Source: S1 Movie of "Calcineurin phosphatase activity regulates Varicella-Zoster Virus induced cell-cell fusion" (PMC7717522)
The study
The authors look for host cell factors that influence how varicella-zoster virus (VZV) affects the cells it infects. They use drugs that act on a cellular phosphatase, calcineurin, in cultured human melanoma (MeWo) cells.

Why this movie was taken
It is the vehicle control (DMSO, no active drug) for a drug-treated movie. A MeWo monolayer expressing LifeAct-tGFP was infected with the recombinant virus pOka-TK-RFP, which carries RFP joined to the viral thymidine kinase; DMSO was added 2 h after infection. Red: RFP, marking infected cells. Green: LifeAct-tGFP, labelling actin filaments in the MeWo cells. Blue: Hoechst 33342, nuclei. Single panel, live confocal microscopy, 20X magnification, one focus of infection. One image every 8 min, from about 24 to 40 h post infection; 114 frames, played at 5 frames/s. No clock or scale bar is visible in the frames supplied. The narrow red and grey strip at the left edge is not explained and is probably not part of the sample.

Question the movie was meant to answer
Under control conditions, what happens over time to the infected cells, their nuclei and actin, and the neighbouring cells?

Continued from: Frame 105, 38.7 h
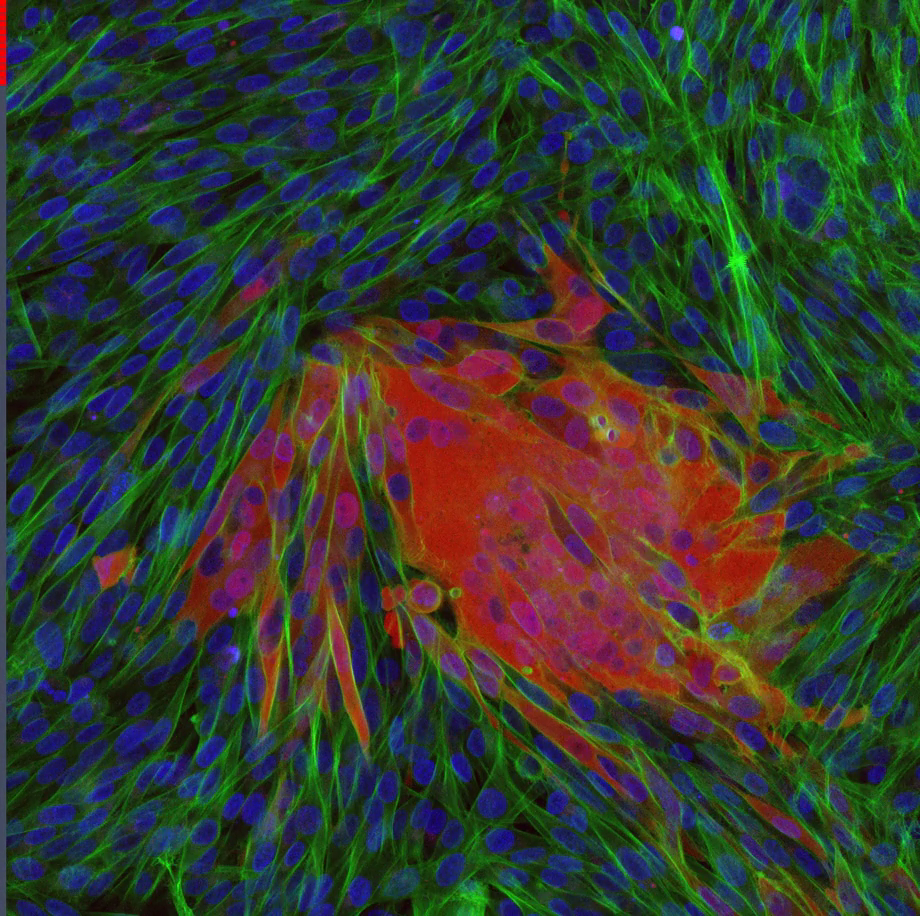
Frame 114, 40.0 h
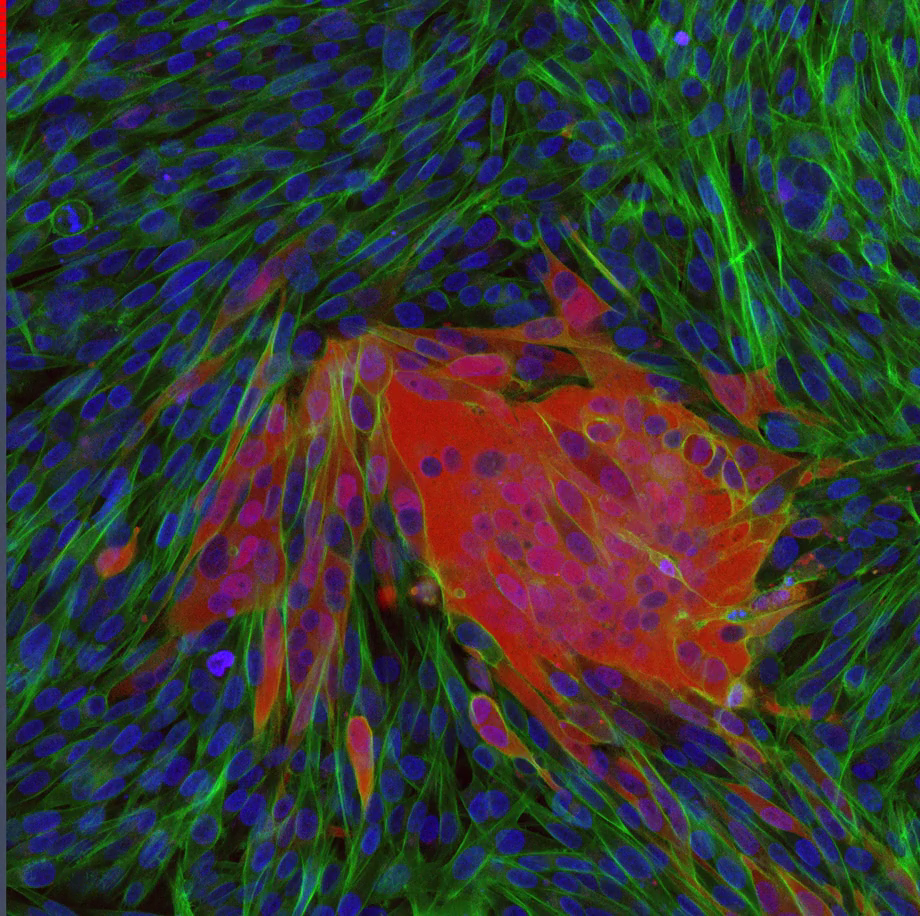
By the end of the movie the syncytium is still gathering nuclei, but its RFP-filled area has stopped growing since 38.7 h as parts of its surroundings contract and die. In the bare upper-left cytoplasm, the three RFP-containing nuclei continue toward the cluster. A large, round, RFP-poor nucleus appears behind them at 38.9 h and travels nearly three of its own diameters toward the cluster in about an hour; two smaller ones follow from 39.7 h. This supports active inward transport of recently acquired nuclei, probably by microtubule motors, though cytoplasmic flow could contribute. Of the two spindle cells lying across the centre, one is now nearly as RFP-rich as its surroundings and the other stays paler. Both keep actin outlines, so fusion is not established.

Tension still shapes the edge: the right side rounds into an actin-lined arc, and a gap opens along the upper margin from about 39.3 h. The far-right second syncytium loses its hold at about 38.9 h, pulls in and leaves RFP-positive debris, and its nuclei shrink into bright bodies by 39.4 h, next to the clumped nucleus of the spindle cell. The torn-off body on the left blebs, shrinks and loses RFP by 39.9 h. Death is likely in all three places. Two infected spindle cells become compact but stay separate.

Farther away, an RFP-negative cell rounds with condensed chromosomes from about 39.7 h, so uninfected cells are still entering mitosis.

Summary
VZV spread through this MeWo monolayer by infecting neighbouring cells and fusing many of them into a growing syncytium, probably through gB and gH-gL on infected cell surfaces. At 24.0 h, TK-RFP filled a compact focus of about thirty nuclei still crossed by many actin borders. Some growth came in abrupt steps: RFP-negative cells filled with RFP within one 8-min interval at 24.1, 25.6 and 37.2 h, one of them in metaphase. By 26.0–27.8 h, internal borders had thinned or vanished and nuclei were gathering centrally, leaving bare cytoplasm to one side. The syncytium rounded behind an actin-lined edge by 33.5 h, then enlarged as flanking cells joined. The RFP-filled area grew about fourfold by 38.7 h, then levelled off. RFP-poor nuclei appeared at the margins, probably newly acquired, and some moved inward.

Infection also extended beyond the syncytium. Spindle cells on the left gained RFP, and several apparently fused; others stayed separate, and some migrated. A binucleate piece tore from the left margin at 38.2–38.4 h. That piece, a spindle cell whose nucleus fragmented and a small second syncytium on the right had probably died by the end. Most surrounding uninfected cells kept their aligned actin, and some entered mitosis.

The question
The movie answers this partly, and clearly for overall morphology. Under DMSO, infected cells form an expanding syncytium, lose internal actin borders and cluster their nuclei, while neighbours are incorporated or become RFP-positive. The 24.0, 27.8, 33.5, 36.7 and 40.0 h frames show this progression best. The abrupt RFP fills are the strongest evidence for individual fusions; slower changes are less certain, because no membrane marker is present and cells can overlap. Transmission itself is not visible, since RFP reports viral expression or cytoplasmic mixing. One focus without its drug-treated partner shows neither how typical this behaviour is nor what calcineurin contributes.

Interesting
Nuclei gather around a granular, actin-speckled patch, evident by 36.7 h, and nuclei entering the bare cytoplasm from 38.4 h move toward the cluster around it. It may be a shared microtubule-organising region. I am confident of the clustering, but not of the mechanism. Centrosome, Golgi and microtubule labels, plus acute nocodazole or dynein inhibition, would test it.

Some RFP-rich spindle cells touch infected neighbours for hours yet keep actin borders at 40.0 h. They may have less surface gB/gH-gL or a cortical barrier to fusion. In contrast, two RFP-poor cells that contracted around bright actin, at about 33.1 h and from 34 h, later apparently merged, so cortical collapse may accompany fusion. My confidence is moderate, given possible overlap. Glycoprotein staining, a membrane dye and z-stacks of the same cells would help.

Nuclei stay RFP-poor long after RFP surrounds them. In the cell that filled at 37.2 h, nuclear RFP was about a tenth of the cytoplasmic level at first and about a third by 40.0 h. Slow entry of TK-RFP could make this a rough clock for recent fusion, though its rate may differ between nuclei. My confidence is moderate, from one cell with a dated fill. Photobleaching single nuclei would measure entry, and mixing differently labelled cells would date fusion independently.

